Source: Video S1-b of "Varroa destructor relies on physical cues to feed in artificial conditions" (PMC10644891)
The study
The authors keep adult female mites, collected from sealed honey bee brood, in artificial feeding chambers and small arenas. They test which kinds of cues the mites use to find a liquid food source behind a thin stretched Parafilm membrane, and record their behaviour on different surfaces.

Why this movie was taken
To document at close range the behaviour of a female mite under a stereomicroscope. After a title card, a mite is seen from the side. No genetic marker or fluorescence is used. The study's liquids are coloured with a blue food dye (FCF blue), so the blue-green curved surface under the mite is probably a Parafilm-covered bubble of dyed liquid, though no label says so. The treatment, liquid, frame interval and scale are not given. The video's identity is inferred from the side view and file order; whether the file also holds other views is unsure.

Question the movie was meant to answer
What does the mite's body do while it is on the surface, and does any movement change or repeat over time?

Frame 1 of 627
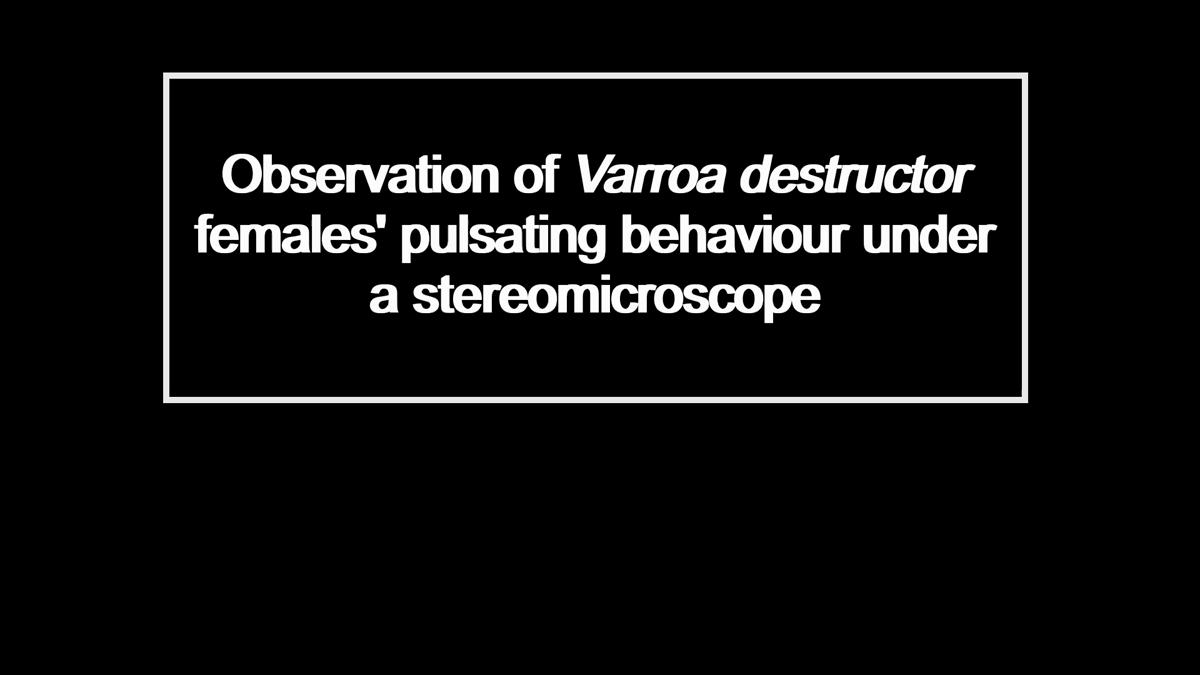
The animal in this system is an adult female Varroa, a flattened parasitic mite little more than a millimetre long. She has a hard dorsal shield and several ventral plates, joined by flexible cuticle that lets the body change depth. In mites generally, dorsoventral muscles squeeze the body and raise fluid pressure, which helps extend legs and mouthparts. Eight short legs end in adhesive pads that grip the host, and the forelegs carry a sensory pit organ used for smell. At the front, the pedipalps probe the surface, the chelicerae cut the cuticle, and a muscular pharynx sucks up fluid. On bees she takes haemolymph and fat body tissue.

The experiment replaces bee cuticle with stretched Parafilm over liquid, asking which cues make a mite recognise a place to feed. Here the question is what her body does on such a surface, and whether any movement repeats.

No mite is visible yet, so her state is unknown. The title card only says that the authors observed "pulsating behaviour" in females, which is their name for it and not yet evidence. Rhythmic movement could come from pharyngeal sucking, body-wall muscles or leg flexion rocking the whole body; telling these apart depends on which parts move together.

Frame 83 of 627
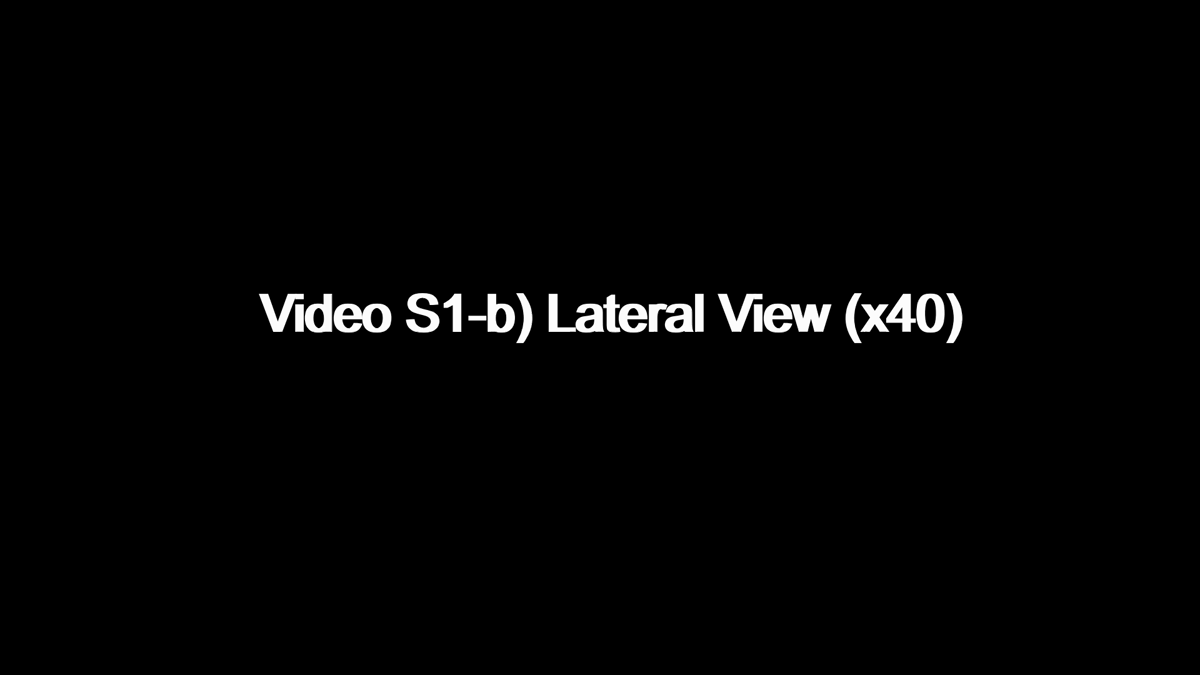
The mite is still out of sight, so nothing can yet be said about her behaviour. The new card does settle that this is Video S1-b, a lateral view at ×40, which had only been inferred.

The side view matters because it shows the axis along which a mite's body can change depth. If dorsoventral muscles squeeze her, the dorsal shield should move toward the ventral plates while her feet stay planted and the flexible cuticle between the plates folds. If her legs are flexing instead, the whole body should rise and dip with its depth unchanged. Pharyngeal sucking happens inside the head region, beneath opaque cuticle, and would probably show only indirectly, as slight movement of the mouthparts or, if she takes in dyed liquid, as colour in the gut. These are predictions to test once she appears.

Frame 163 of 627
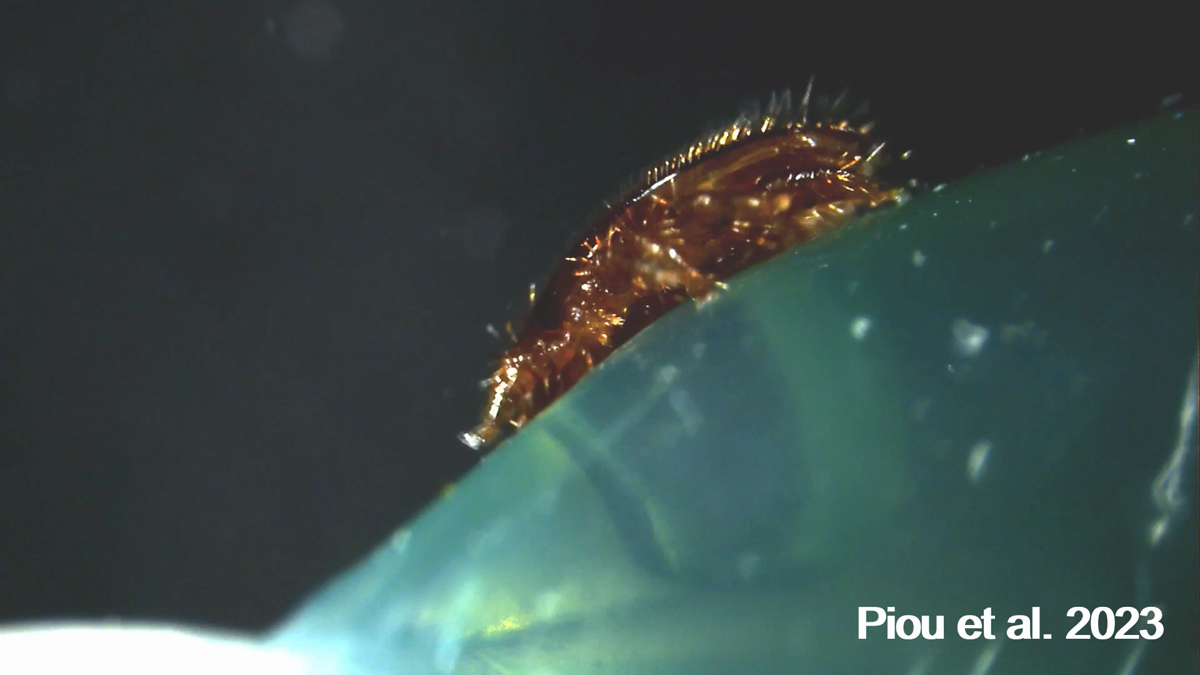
The mite is now in view, holding herself low against the curved, presumably Parafilm-covered surface, with her short legs mostly tucked beneath the shield. Her front end probably points downslope, where a leg reaches out and ends in a pale tip that looks like an adhesive pad. On bees, the same flat, gripping posture helps a mite resist grooming and brings her mouthparts to the cuticle. Here the mouthparts are hidden, so she could be feeding, probing or simply resting.

The side view exposes the flank below the arched, bristle-edged dorsal shield. At her probable rear a tapering, bristly limb, most likely a hind leg, reaches back and plants its own pale tip, with a visible gap between it and the shield. Her legs hide the belly itself, so true body depth cannot be read directly. If dorsoventral muscles squeeze her or her legs bend, the shield should sink and that gap should narrow either way. This is her first appearance, so it gives a starting posture but no evidence yet of pulsation.

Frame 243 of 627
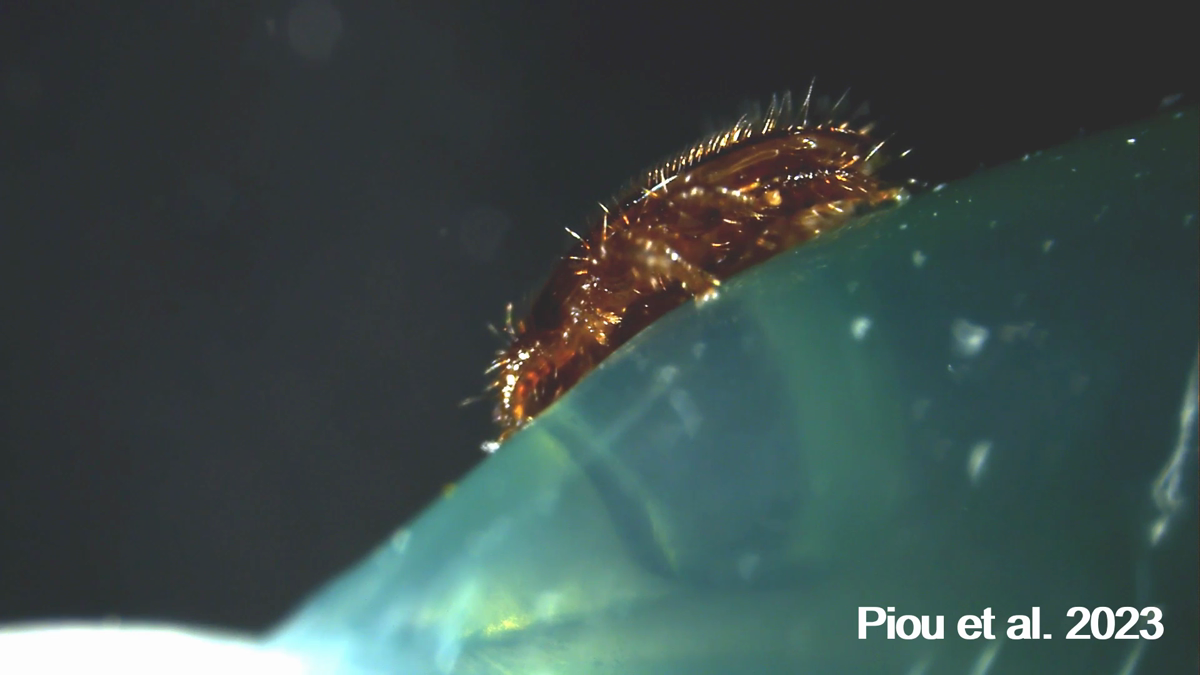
The mite settles from a reach into a fixed grip. Early in the interval she draws in the outstretched front leg and sets its pale pad, which had been held just clear of the membrane, down onto it closer to her body. Flexor muscles probably pull the leg in, and the soft pad then spreads against the film. The foot beneath mid-body stays in place, so this is one leg repositioning rather than a walking step. Bristles along her front margin also show more clearly, suggesting a slight tilt of the body as the leg came in.

After that she is nearly motionless. The shield's arch, her planted feet and the gap toward the rear hold steady, so neither body squeezing nor leg-driven rocking is evident yet. A quick pulse could fall between these sampled moments. Anchored feet would brace her for piercing or sucking, but also for rest, and her mouthparts remain hidden.

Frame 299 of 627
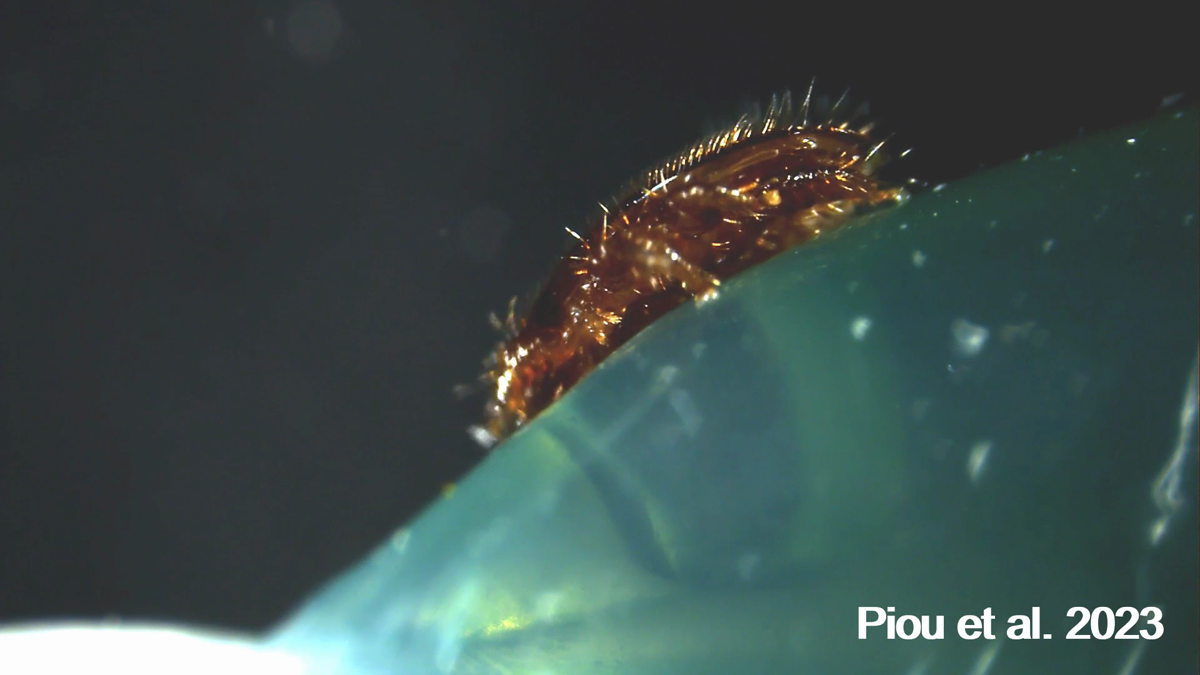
The mite holds still for most of this interval, then abruptly begins to move a front leg. Its pale pad stays on the membrane until the end, when it swings forward and slightly up and seems to come free. The leg and its bristles blur, so the movement is fast compared with the long hold before it. The pad has probably been peeled off, with fluid pressure helping to extend the leg. If this is a foreleg, which carries the smell organ, she may be sampling ahead, but a change of grip would look the same.

The foot under mid-body, the shield's arch and the rear gap do not shift, so this is a local leg movement, without visible squeezing or rocking of the body. The front bristles move with the leg, so many probably belong to it, which weakens my earlier suggestion of a body tilt. A second leg movement after a pause is not yet a rhythm.

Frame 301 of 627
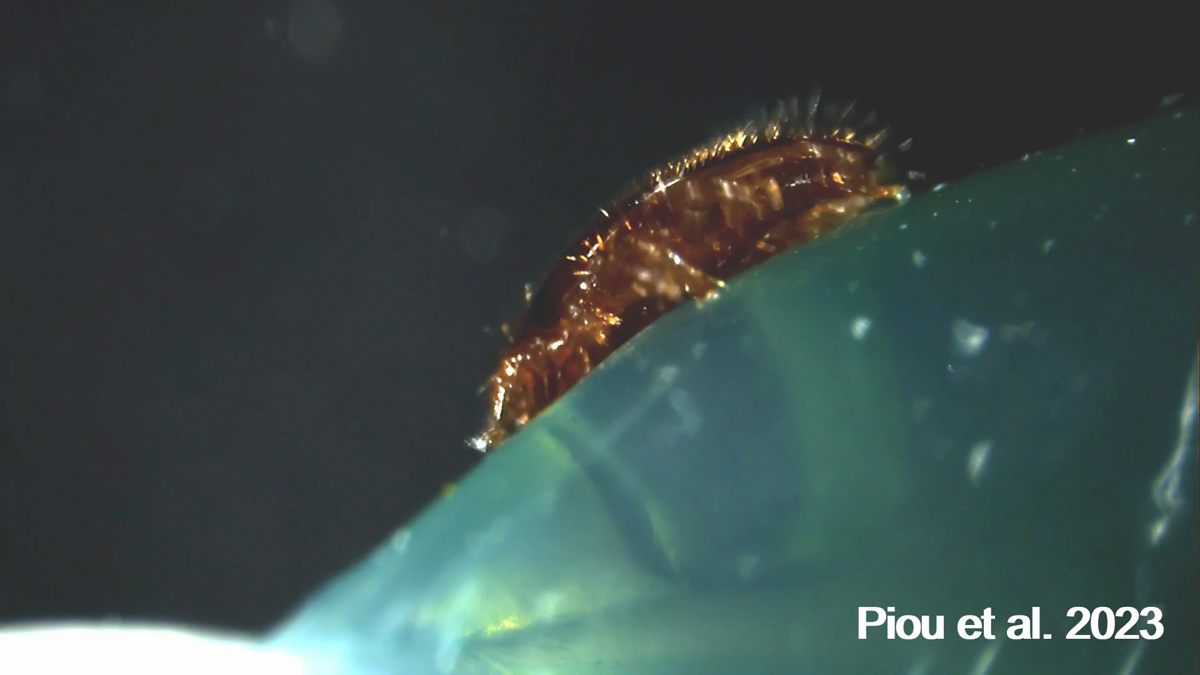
The mite now makes a quick whole-body movement: her dorsal shield drops toward the membrane, most clearly at the rear, within one or two frames. The foot under mid-body and the hind foot stay planted, so she is not stepping. Her flank and folded leg smear into streaks running toward and away from the film, showing that the side of the body moves too. Toward the rear, the space between the shield and the hind leg narrows. Dorsoventral muscles folding the flexible cuticle could do this, but leg flexors pulling the body down against gripping pads would look the same, because her belly is hidden.

The front pad comes back down onto the film as the shield sinks. The leg movement I called local was therefore probably linked to this body movement. This could be one stroke of a pulse, but no return or repeat is visible yet, and nothing shows that she is sucking.

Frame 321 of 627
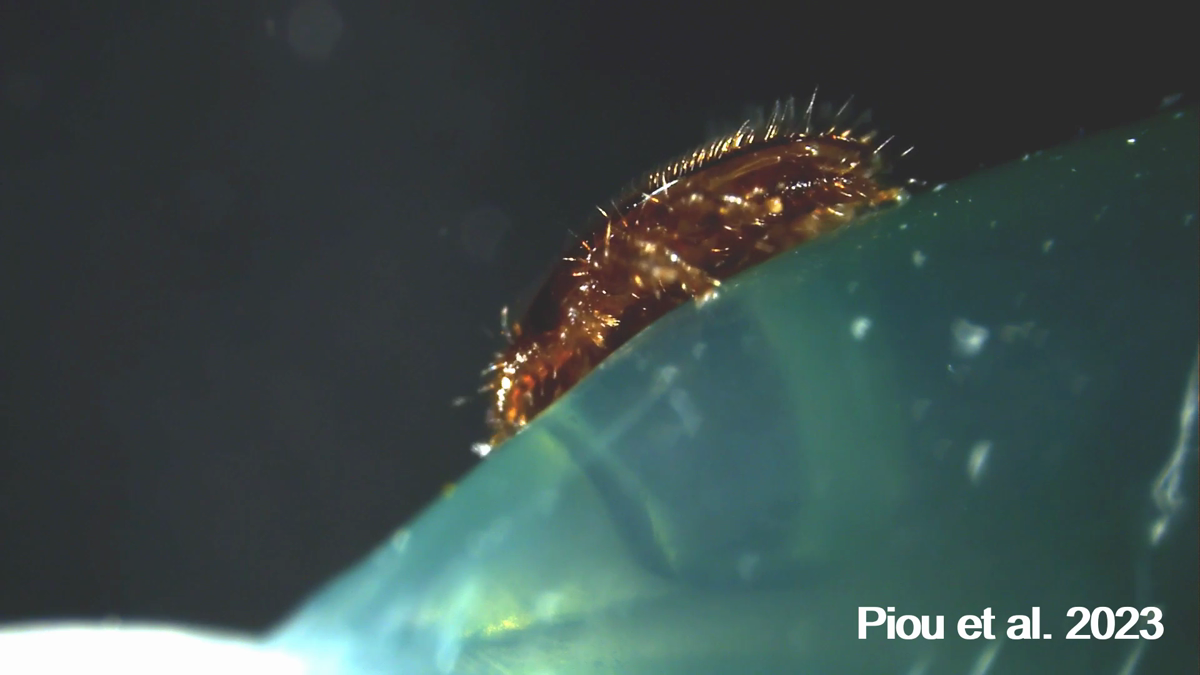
The mite stays lowered after the drop and then sinks further. Her front leg settles onto its pad and her flank is sharp again within a few frames, but the rear of her shield does not come back up: it rests about a twentieth of her height below its earlier level. Around frame 317 it drops a second time, roughly doubling that depth. It overshoots briefly, eases back by about a third and is still low in the current frame.

Her mid-body foot, front pad and hind foot keep their places, so muscles are lowering the body over anchored feet, without a step. The sinking is greatest at the rear and fades toward the front, which means that the stiff shield tilts as well as drops. The upper part of the hind leg sinks too, by about half as much as the shield, so bending legs probably take part. A sustained contraction of dorsoventral muscles could add to it.

Two drops with no return between them look like a posture lowered in steps more than a beat. Her hidden mouthparts leave feeding untested.

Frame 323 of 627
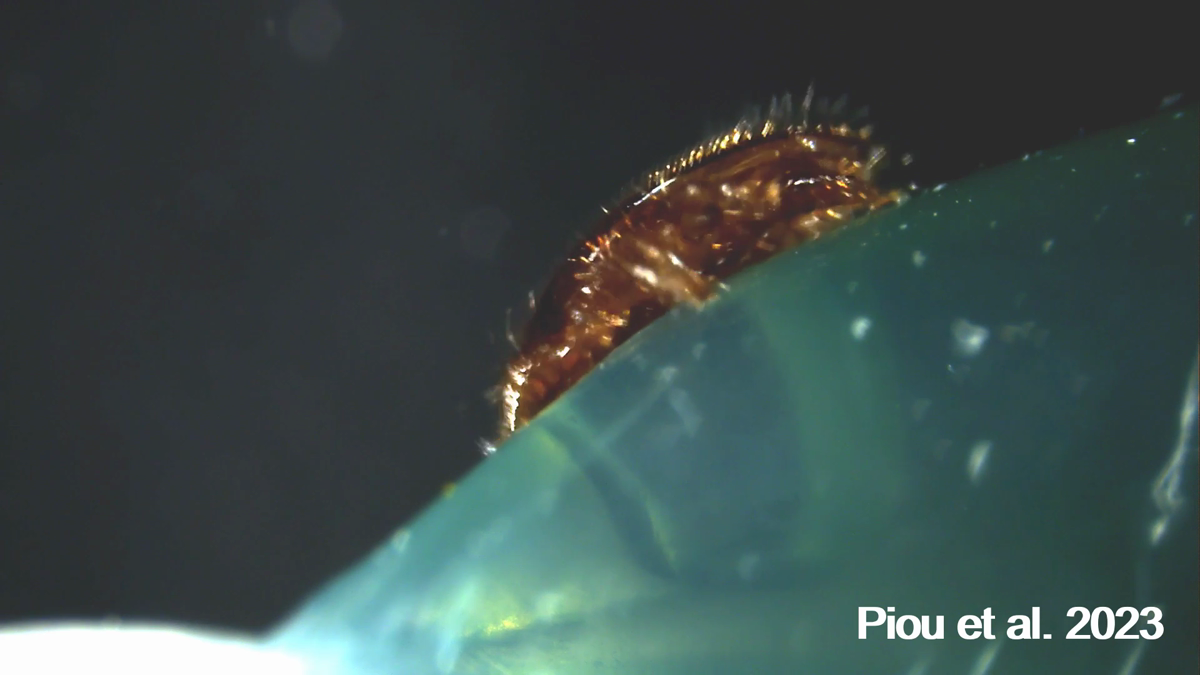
The mite releases the lowered posture in one fast stroke: within two frames the rear crest of her shield springs up almost to its level before the drops, while the joints of the mid-body leg swing down toward the membrane and her front end draws back. The mid-body leg smears into streaks and its long bristles swing down against the shield. The front leg's bristles bunch closer to the film, and the pad is pulled in.

This is the return that the two drops lacked. The shield and the leg joints move in opposite directions. A leg straightening over a planted foot would do exactly this, because the bent joint drops as the body is pushed up, so leg extension is the simplest cause. Relaxing dorsoventral muscles and recoiling cuticle could help, but the hidden belly leaves that open. The mid-body foot is too blurred to rule out a small slip.

Two downward steps and one release now make a complete cycle. A regular rhythm and any link to feeding remain unproven.

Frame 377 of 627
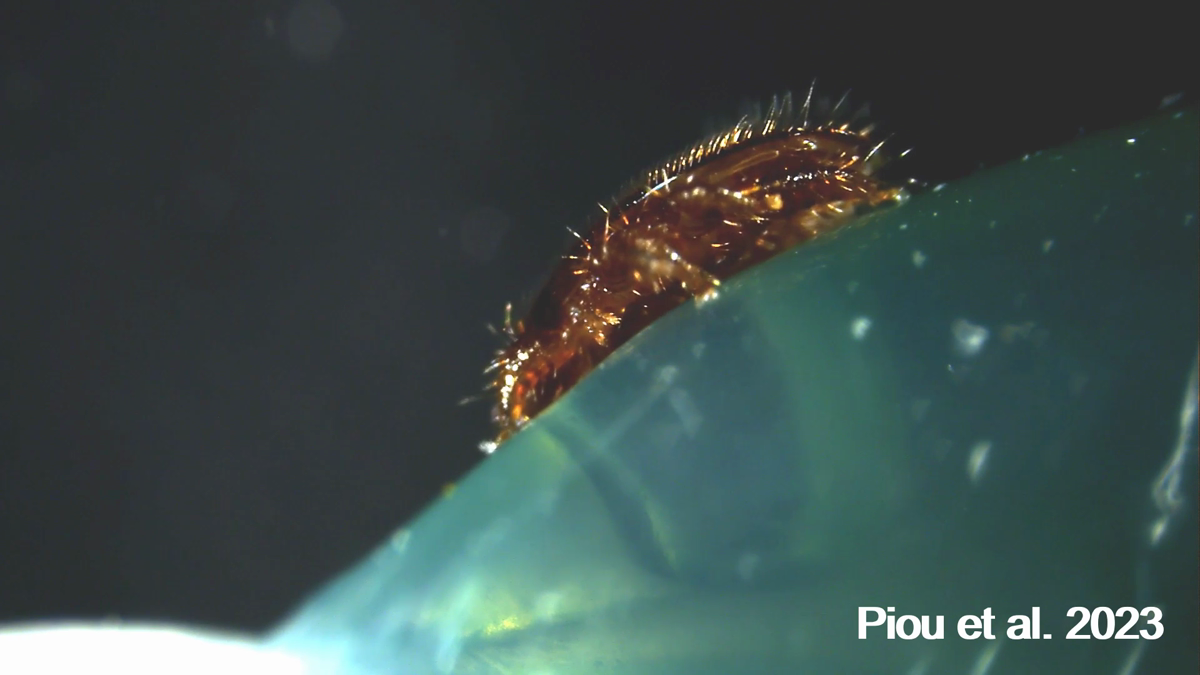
The mite finishes her upward stroke and goes back to bracing. Her shield ends very slightly above its old resting level and settles within several frames. The mid-body leg joints rise most of the way within about four frames, then creep the rest over the following hold. Her front end extends again. Relaxing leg muscles, elastic cuticle and body-fluid pressure probably restore the posture together. Her mid-body foot is sharp again at its earlier contact, so it did not slip lastingly; she moved over a fixed anchor.

Through the long hold that follows, only the front leg clearly moves: around frame 359 its pale pad shifts briefly outward and up, then resettles in nearly the same place. Her shield, flank and rear gap stay still. A front-leg movement also came just before the first drop, but this one has no visible body stroke with it, so the two are not always coupled. She may be tapping the film or renewing her grip.

So far she has shown one stepwise lowering and one quick release, followed by a pause. No dye is visible in her body, and feeding remains untested.

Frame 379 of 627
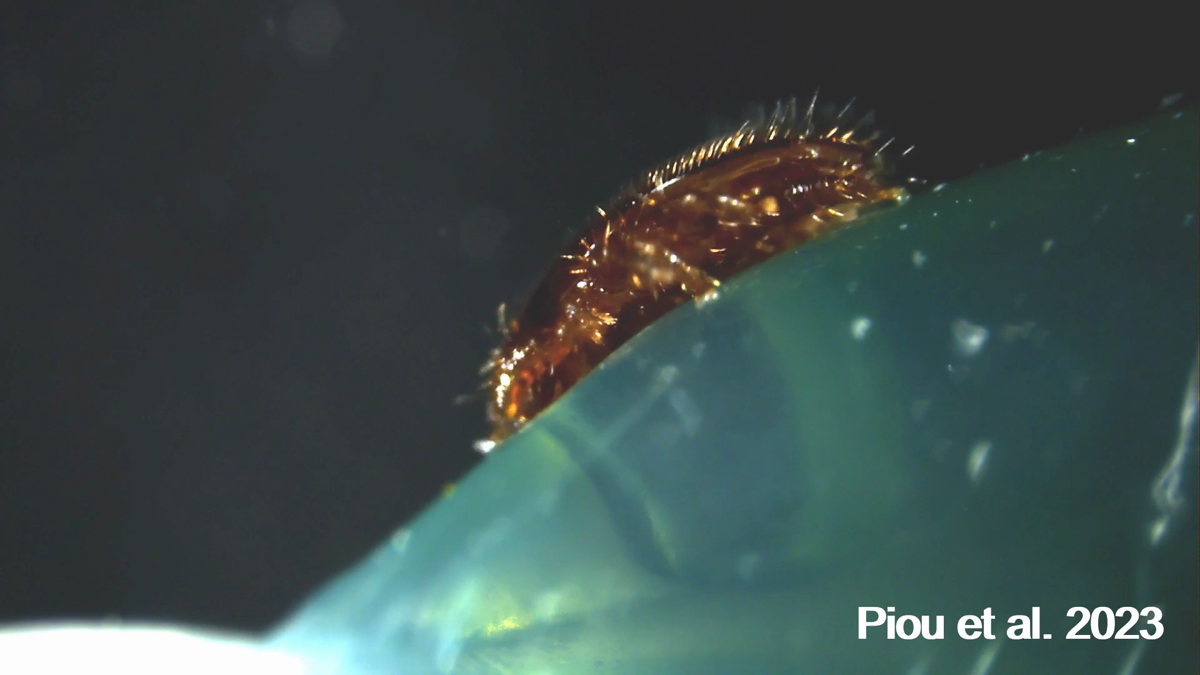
The mite ends her pause with another body stroke: within two frames the rear of her dorsal shield sinks toward the membrane by about a tenth of her height, and the upper rear flank moves down with it. The middle of the shield goes down about a third as far and the hind foot stays put, so the shield tilts down at the rear. This is the third such drop. As before, dorsoventral muscles contracting in the rear body would fit, but bending hind legs could also pull the shield down, and the upper part of the visible hind leg does sink along with it.

Her front end and front pad edge slightly forward at the same time. Squeezing the rear may push body fluid forward, but a small forward lean over her legs would look similar. The mid-body foot keeps its place, so this is no step.

A repeated rear-centred drop strengthens the case for a recurring movement. The gaps between drops are uneven, about 16 and then 62 frames, the return of this one is not yet visible, and sucking is unproven.

